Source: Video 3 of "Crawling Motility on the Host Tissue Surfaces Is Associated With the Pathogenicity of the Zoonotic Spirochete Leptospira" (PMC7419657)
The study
The authors add pathogenic or non-pathogenic Leptospira, which are spirochete bacteria, to confluent layers of cultured kidney cells from six mammalian species. They film single bacteria, sort them as swimming, adhered or crawling, and track their positions to measure speed and mean square displacement.

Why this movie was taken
It is an example of single-cell behaviour on a host cell layer, here L. interrogans serovar Manilae (a pathogenic serovar) on the dog kidney line MDCK-NBL2, as printed in the frame. The bacteria constitutively express GFP and appear bright on a dark background; no label for the kidney cells is described. Single panel, epi-fluorescence, 40x objective. Bacteria were incubated with the cells for 1 h at 37°C before observation. The methods give recording at 30 frames per second, but the file seems to contain repeated frames, so the real time per frame and the playback speed are unsure. No clock or scale bar is visible in the frames seen.

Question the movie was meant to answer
How do individual bacteria on the kidney cell layer move, if at all, and how do their position and direction change over time?

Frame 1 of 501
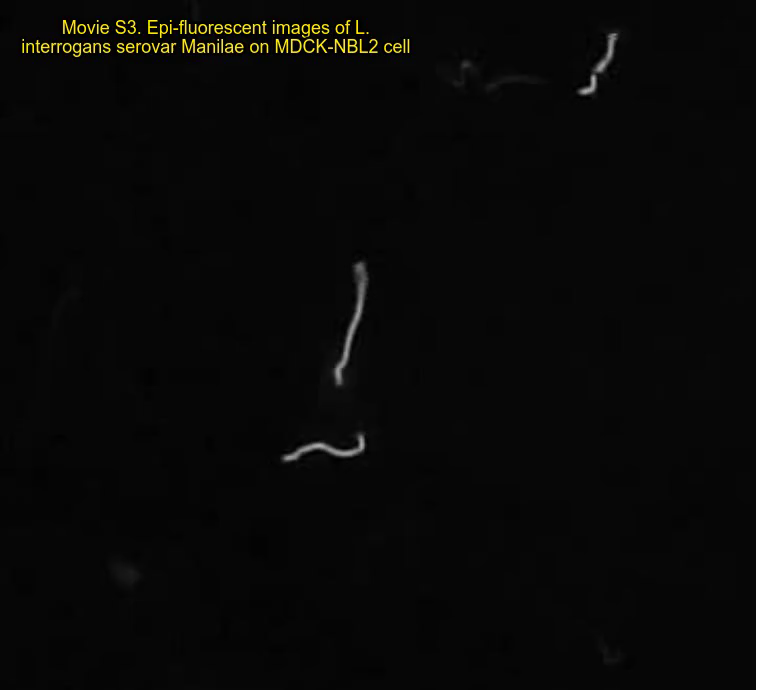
Leptospira interrogans is a thin spirochete that moves without external flagella. From other work, each end carries one flagellum in the periplasm, between the outer membrane and the coiled cell body. Each motor turns its filament, bending that end into a hook or a spiral and making the body roll. In liquid, the leading end tends to be spiral and the trailing end hooked. On a surface, outer-membrane adhesins that bind the substrate but can shift in the membrane are thought to turn this rolling into crawling. Here the bacteria have had an hour to settle on MDCK kidney epithelium, which is unlabelled and so invisible. The experiment asks whether each one swims, stays anchored or crawls, and how far it gets.

Three GFP-expressing bacteria lie sharply in focus, probably at or near the epithelial surface, while fainter, blurred ones probably sit at other depths. The lower central bacterium has a wavy body with one sharply hooked end. Its neighbour is straighter, with a short bend at one end and a broad, smeared opposite end, which may be gyrating or tilted out of focus. The third, farther off, is also bent at an end. These shapes fit flagella acting at the ends, but one frame cannot separate adhered from crawling bacteria or show direction.

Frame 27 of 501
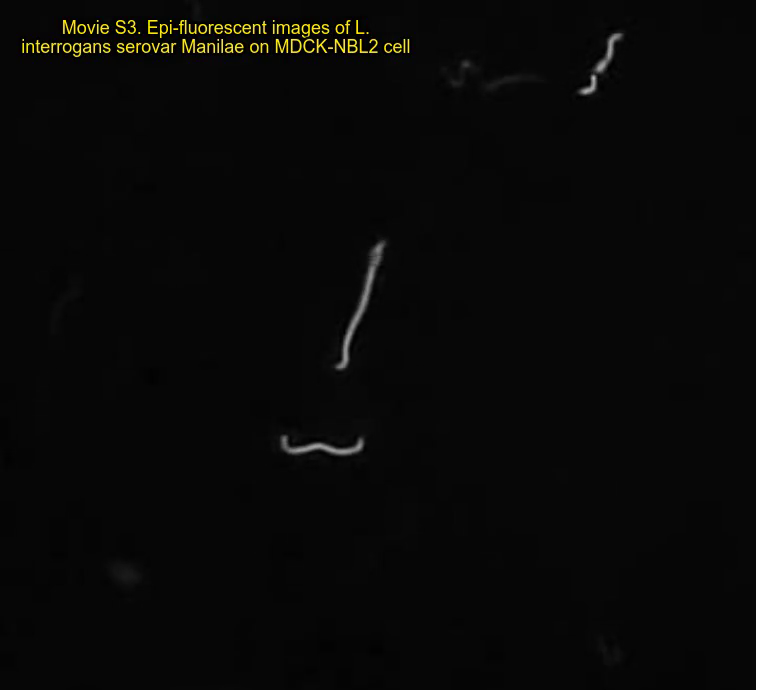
The straighter central bacterium is most likely crawling. It advances along its own axis, away from its wavy neighbour, by about 15% of a body length, and both ends shift together. The neighbour's mid-body crest stays put, so stage drift is not the cause. The leading end is the smeared one, now faintly banded, as expected for a turning spiral. The trailing hook has swung to the side, suggesting that this end or the whole body rolls. Sharp focus along the body favours travel on the epithelium, although slow swimming just above it is not excluded.

The wavy bacterium hardly leaves its place but is powered and slips lengthwise by about a tenth of its length: its sharp hook shortens as the opposite arm lengthens, while the mid-body crest stays fixed between them. The lengthening end blurs, then flips across the body axis into a second hook. Probably the motor at that end keeps turning while adhesins hold the body but let it slide. The distant third bacterium stays in place, with only one tip wagging. Adhesion therefore does not require stopped flagella.

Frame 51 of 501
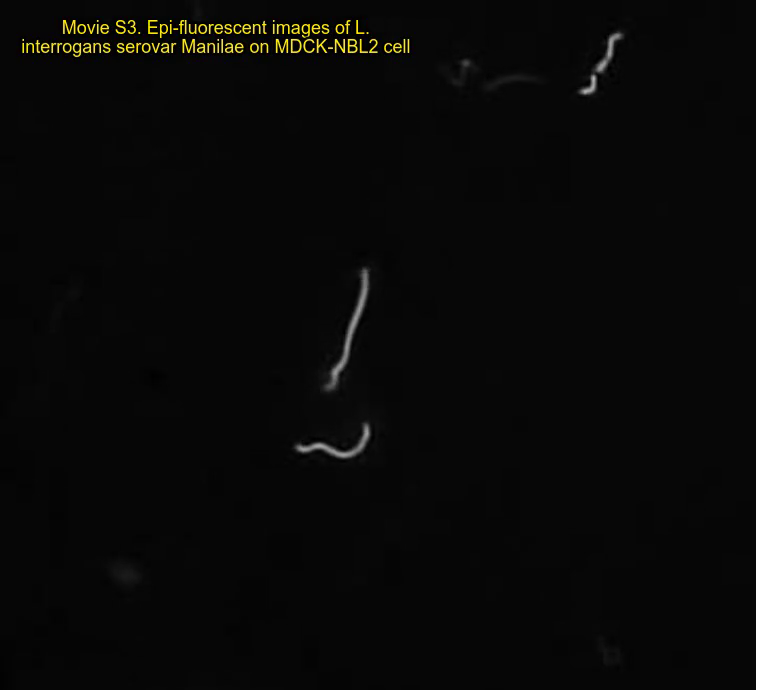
The central bacterium reverses without turning round, probably because its flagellar motors have switched rotation. It first stalls while its leading end changes from the faintly banded, spiral-like form to a distinct hook and then nearly straightens. It then backs toward its wavy neighbour by roughly a fifth of a body length. Meanwhile the formerly trailing hook becomes a blurred, irregular tip that now leads. This swap of end shapes matches the link between rotation direction and end shape known from swimming Leptospira [PMC8837006], and supports active movement over drift. Reversals cancel earlier progress, so fast motors need not carry a cell far.

The wavy bacterium reverses too, sliding lengthwise by about a fifth of its length. The flipping hook crosses the body axis and is drawn in to a short stub, while the opposite hook lengthens into a broad curve by nearly the same amount and the mid-body bends stay nearly fixed. Such a paired exchange is hard to explain by rolling of bent ends alone. It suggests that adhesins hold the surface while the body passes through them, probably because they can shift in the outer membrane. The distant bacterium remains in place, with only slight tip movement.

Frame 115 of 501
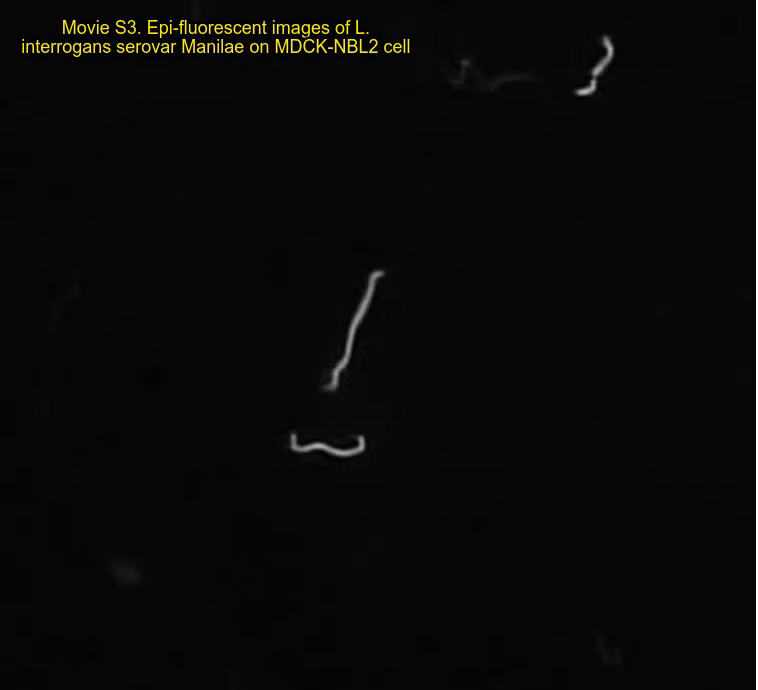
The central bacterium reverses a second time, so its flagella are moving it back and forth with little net gain. It first keeps backing toward its wavy neighbour by about a tenth of a body length, with that end blurred, then turns back without rotating end for end and regains about the same distance. The end facing the neighbour trails again and forms a sideways hook, as expected after a motor switch, but the other end is also bent rather than clearly spiral, so the link to shape is only partial. Its axis also tilts slightly, perhaps because contacts shift.

The wavy bacterium keeps sliding back and forth through its contacts, by up to a quarter of its length. When its hook lengthens and folds over the body, the opposite arm shortens; when that arm extends, the hook shrinks, while the mid-body bends barely move.

The distant bacterium also slips: it moves about 15% of its length along its own kinked path toward the faint out-of-focus cells, its leading arm lengthening past a fixed bend, then slides back to nearly where it began. A dim gap about a third of the way along the body shifts with it. Its hold is therefore slippery too, not rigid.

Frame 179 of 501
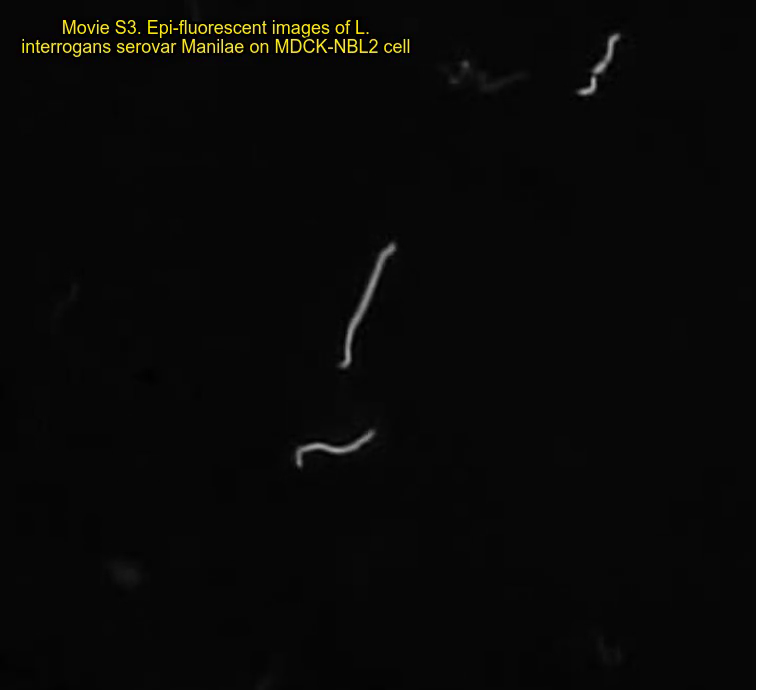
The central bacterium continues its run away from the wavy neighbour and moves about a fifth of a body length, which brings it back to about where it made its first reversal. Most of the advance comes in the first half of the interval, when the trailing end forms a clear hook and the leading tip briefly looks thickened and banded. It then slows almost to a stop as the leading tip straightens and bends. This strengthens the link between end shape and travel that looked only partial before. The slowing could mean that the motor at that end has switched or stalled, or that adhesive contacts are holding the body; no new reversal is visible.

The wavy bacterium repeats its lengthwise shuttle: its folded hook lengthens as the opposite arm shortens, then the hook shrinks as that arm extends. It then turns again and slides about 15% of its length the other way, with the extended arm drawn in and bent sharply across the body axis while the former hook opens out. Its mid-body bends stay nearly in place, so its flagella probably drive sliding without escape.

The distant bacterium flips one bent tip from one side to the other but keeps the other end fixed, consistent with adhesion near that end.

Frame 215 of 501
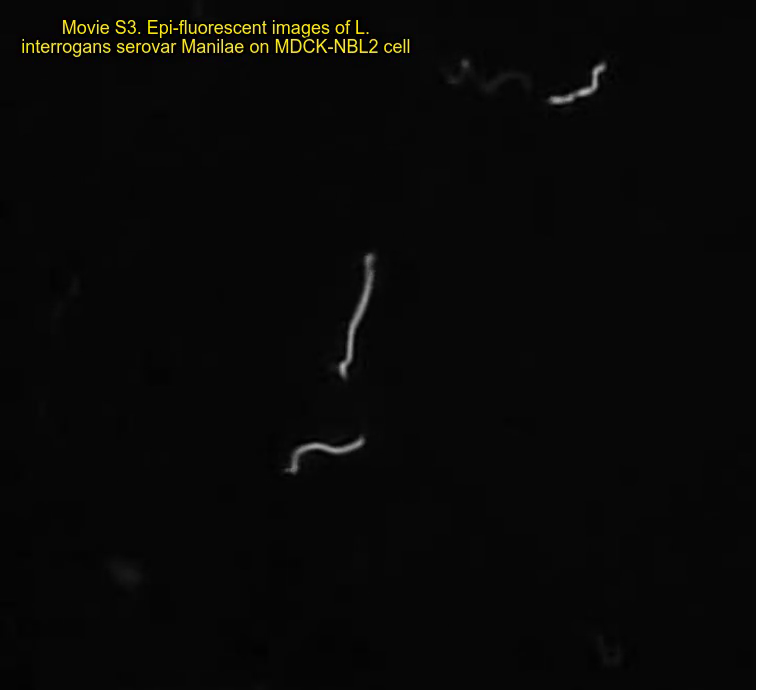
The distant bacterium breaks its hold and crawls, so its long stay in place was reversible adhesion. Both ends shift together by roughly 40% of a body length, mostly early in the interval, while the wavy bacterium's crest stays in place, which rules out stage drift. The body threads through a sharp bend that stays where it was: the leading arm lengthens beyond it, the trailing part shortens behind it, and the dim gap in the body passes from one side of the bend to the other. The bend therefore belongs to the path or the contacts, and the gap to the cell. Probably the motors roll the body through adhesins that hold the surface but can shift in the membrane.

The central bacterium reverses a third time. It stalls while its far tip hooks first one way and then the other, fitting a rolling cell held by its contacts, then backs toward its wavy neighbour by about a tenth of a body length. The end facing that neighbour now leads and turns from a sideways hook to a short, irregular tip, while the whole axis swings by several degrees, suggesting that contacts also pivot.

The wavy bacterium keeps shuttling lengthwise, by about a fifth of its length each way, without escaping.

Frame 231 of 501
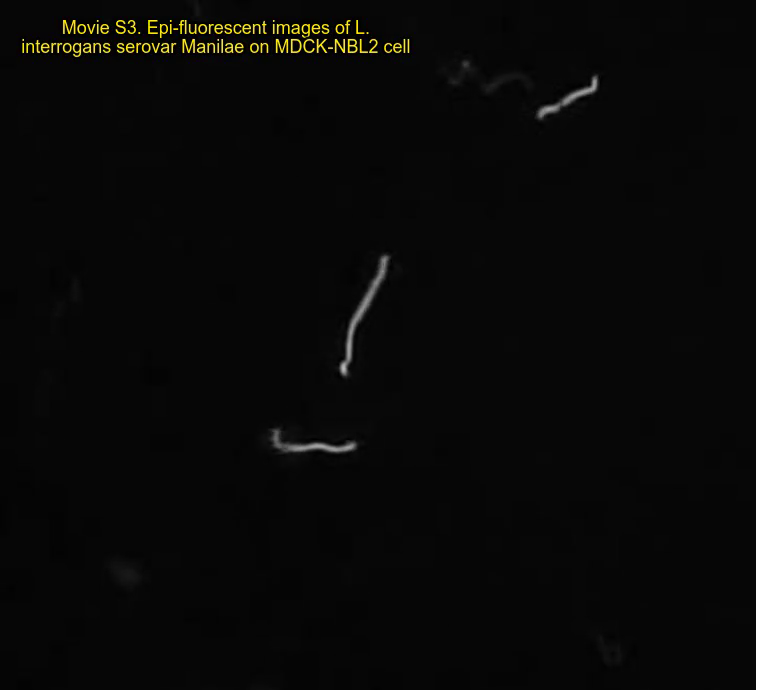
The central bacterium is pivoting rather than crawling: its backward run has stopped, with the neighbour-facing end held in place while the far half swings outward from a mid-body bend. This supports a contact that holds position but allows the body to bend or pivot, probably near the held end or mid-body. The free tip hooks first to one side, then the other, before straightening, so its motor is probably still turning and rolling that end.

The distant bacterium pauses, then resumes crawling in the same direction by about a fifth of its body length. Its leading part lengthens as its trailing hook shortens around a nearly fixed bend, suggesting that the body slides through that contact.

In the wavy bacterium, one arm blurs and flips across the body axis into a hook on the other side, while the opposite end draws in slightly. The mid-body wave flattens but stays in place, suggesting that rolling accompanies the lengthwise slippage.

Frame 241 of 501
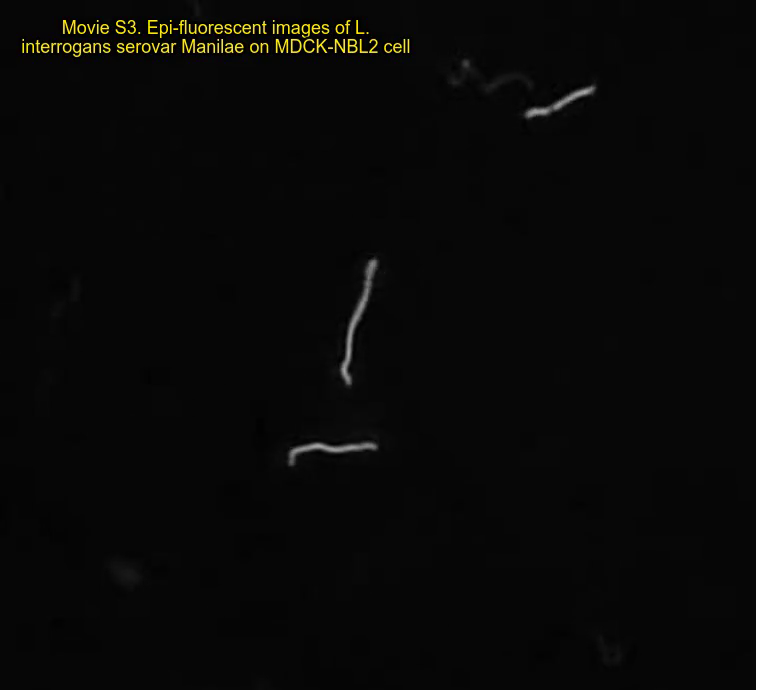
The wavy bacterium makes another short lengthwise crawl: both ends shift together, away from the hooked end, by about a fifth of a body length. The arm beyond the crest lengthens as the hooked arm shortens, and the mid-body bends hardly move, so the body again slides along a path held by its contacts. Meanwhile the trailing hook shrinks toward the body axis, blurs and emerges on the other side, as expected if that end is rolling. Probably flagellar rotation drives this crawl through adhesins that shift or rebind; it resembles the earlier shuttle in size and shows no escape.

The distant bacterium keeps crawling the same way. Its leading end advances while the trailing hook is drawn in around a nearly fixed bend, strengthening the idea of sliding through a contact.

The central bacterium's outward swing was reversible: its far half swings back while its near tip extends slightly toward the neighbour past a fixed bend. That leading tip is bent while the trailing tip becomes thick and banded, so shape does not predict direction reliably here.

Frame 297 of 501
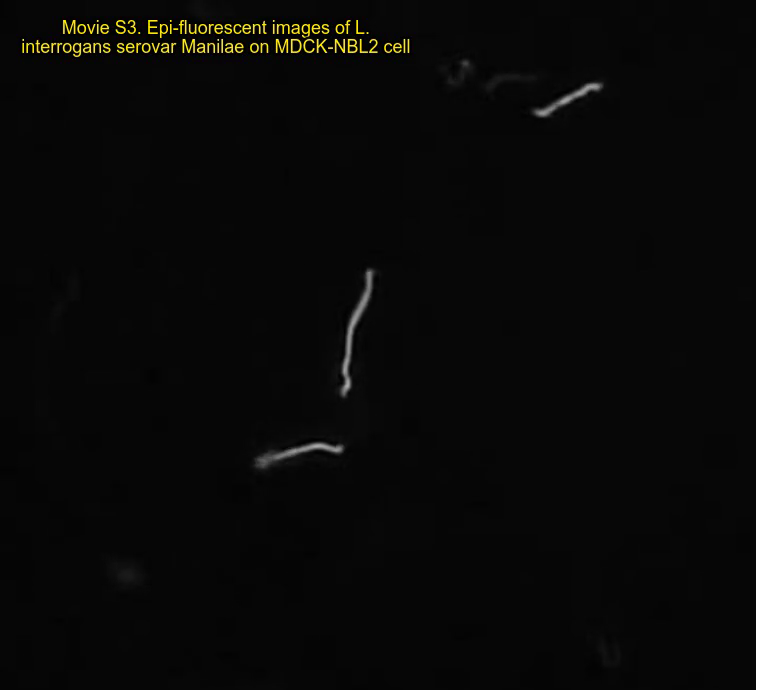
The wavy bacterium reverses and makes its longest slide so far: it creeps on by about a tenth of a body length, then travels roughly 45% of a body length toward its formerly hooked end. It goes in steps, advancing while that leading end is blurred, frayed or doubled, as expected for a gyrating end, and pausing while the same end holds a sharp hook. From other work, swimming Leptospira with both ends hooked or both spiral roll without net travel [PMC8837006], so the pauses may mark brief motor switches. Throughout, its mid-body crest stays fixed while the body passes along it, fitting lengthwise sliding through contacts or a corkscrew-like advance with little slip. Finally the wave behind the crest flattens and the axis tilts, perhaps as rear contacts let go.

The distant bacterium also reverses: it moves about a quarter body length toward the faint out-of-focus cells, pauses, then returns slightly past its starting point without turning round.

The central bacterium slips toward its neighbour by under a tenth of a body length, then stalls while its tips keep reshaping, probably held by contacts despite active motors.

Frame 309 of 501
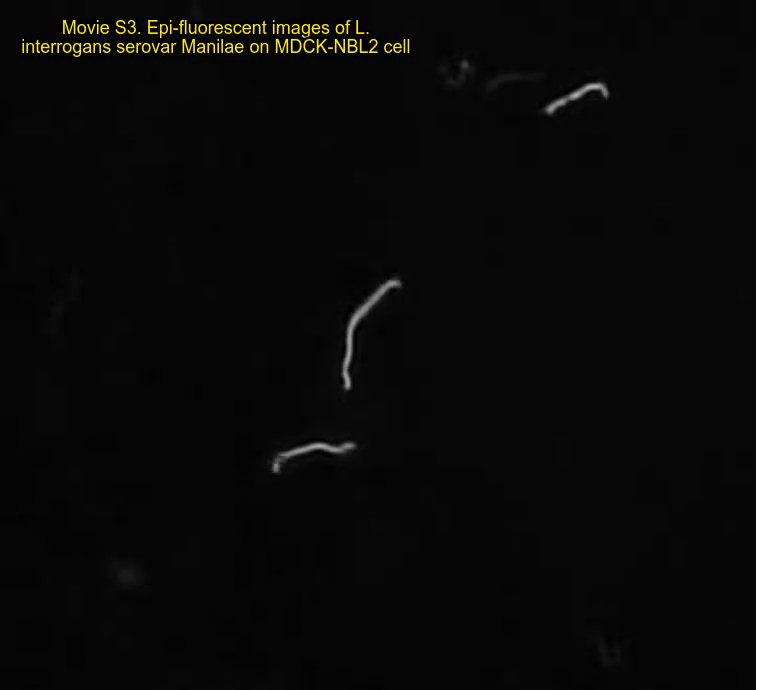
The wavy bacterium reverses again, and its two ends swap shapes as it does so, the clearest sign here that motor switching sets crawl direction. It first stalls with its leading end still frayed, as if gyrating, and its rear bent into a hook. The frayed end then becomes the hook while the rear hook opens out, and the body backs up by roughly 15-20% of its length. The mid-body crest stays almost fixed, so the body again seems to slide through its contacts.

The central bacterium mainly pivots: its far half swings outward by about 25° around the same mid-body bend, while the near half draws back only slightly. A second outward swing makes a contact near that bend likelier, with rolling of the free end probably driving it.

The distant bacterium creeps on away from the faint cells by about 15% of its length. Its leading tip finally hooks, perhaps an early sign of motor switching, but no reversal is visible yet.

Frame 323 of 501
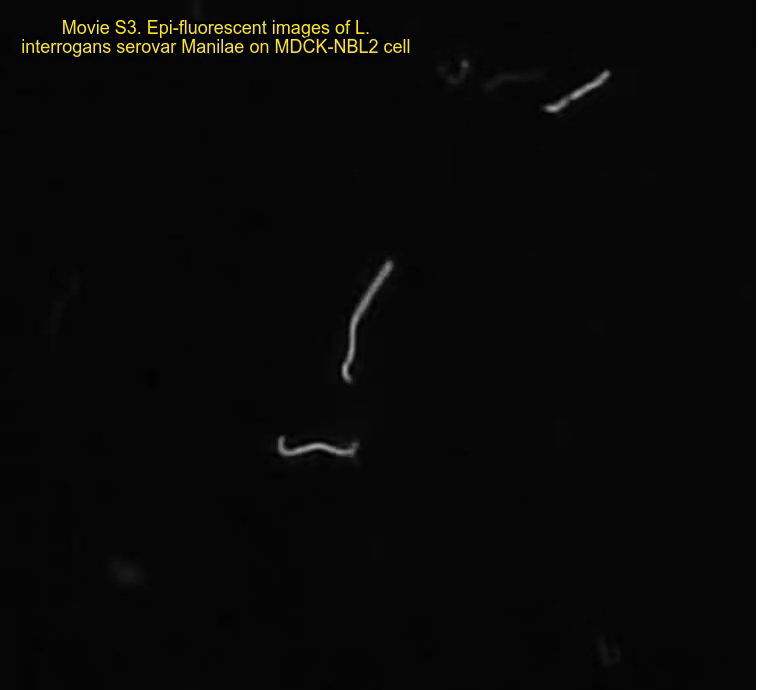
The central bacterium's far half swings back by roughly 20° about the same fixed mid-body bend, reversing its latest outward swing, while the body also slips away from its neighbour by under a tenth of a body length. The near end draws in and curls into a hook as the far tip extends, matching the hook-trailing pattern for this small move. This suggests that the contact near the bend acts as both pivot and sliding point.

The wavy bacterium's backward crawl ends in a near stall with its motors still active. The trailing end frays, re-forms a sharp hook and then flips across the body axis, as expected if that end is gyrating or rolling. The body slips only slightly, mostly early, and the mid-body crest stays fixed. Later the opposite tip also bends, so contacts are probably resisting the motors' thrust.

The distant bacterium pauses too: its leading hook straightens and its rear tip bends slightly, but no reversal follows. The hook in the last note was therefore not a reliable sign of one.

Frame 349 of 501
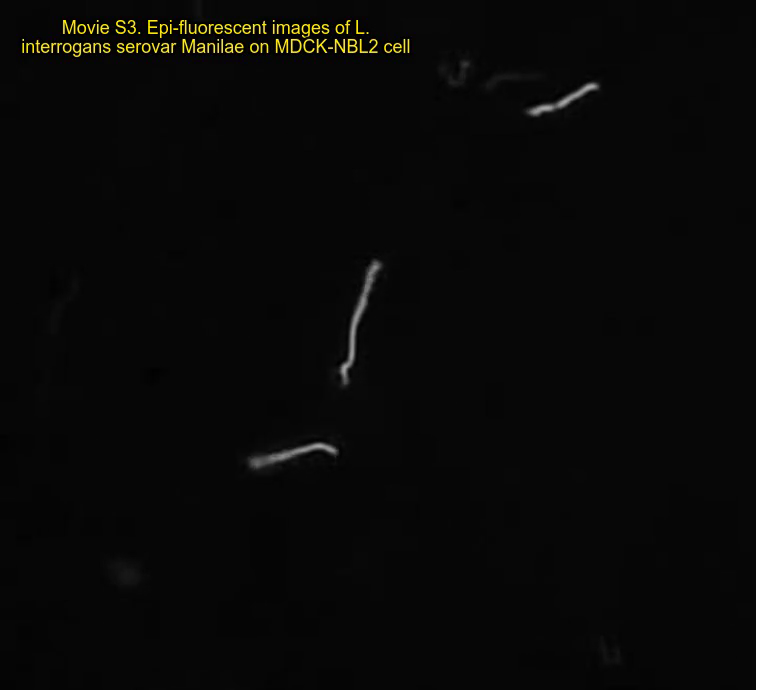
The wavy bacterium reverses yet again and crawls toward its hooked end by about a quarter of its length, past a mid-body crest that stays fixed. Its two advances come as the hook opens into a frayed, thickened tip, with a near stall between them while that tip is hooked again and the rear end bends sharply. A frayed tip probably marks the rotation direction that lets both motors roll the body the same way; from other work, the rolling body, not the spiral end itself, drives crawling [PMC8837006]. The stall would then be a brief switch of that motor or a block at the contacts.

The distant bacterium also reverses after its pause, creeping about a fifth of a body length toward the faint cells as its body kinks at the dim gap and its axis tilts. Its far tip bends just before this move, so the earlier hook may have been part of a slow, interrupted reversal after all.

The central bacterium makes almost no net progress: it slips slightly away from its neighbour and back, while its far half swings inward by roughly 10-15° about the same bend. Its motors probably still turn, but its contacts confine it.

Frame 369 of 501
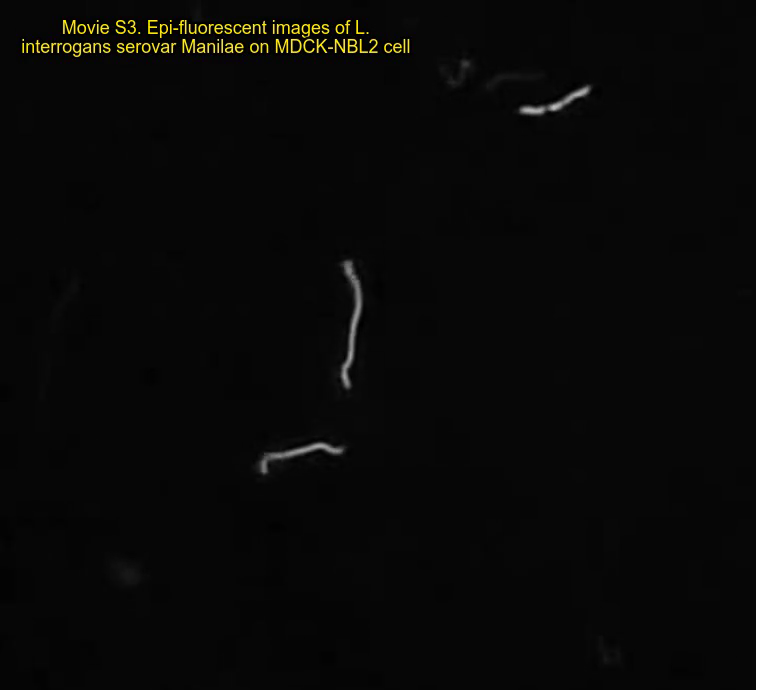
The wavy bacterium reverses yet again, but only after its motors work without moving it. Its frayed leading end holds position for most of the interval, then looks doubled, probably because the end folds back or gyrates faster than the exposure can freeze it. Only at the end does it settle into a sharp, trailing hook, as the opposite arm extends past the fixed crest by just under a tenth of a body length. This again fits a motor switch reversing the slide, although the new run is still very short.

The central bacterium swings its far half by roughly 20° about its mid-body, away from the distant bacterium, while its near end slips only slightly toward its neighbour. Its far tip hooks inward, then opens into a broad bend, so rolling of that end probably drives the pivot.

The distant bacterium creeps on toward the faint cells by about a tenth of its length. Its mid-body kink seems to travel with it, unlike the wavy cell's fixed crest.

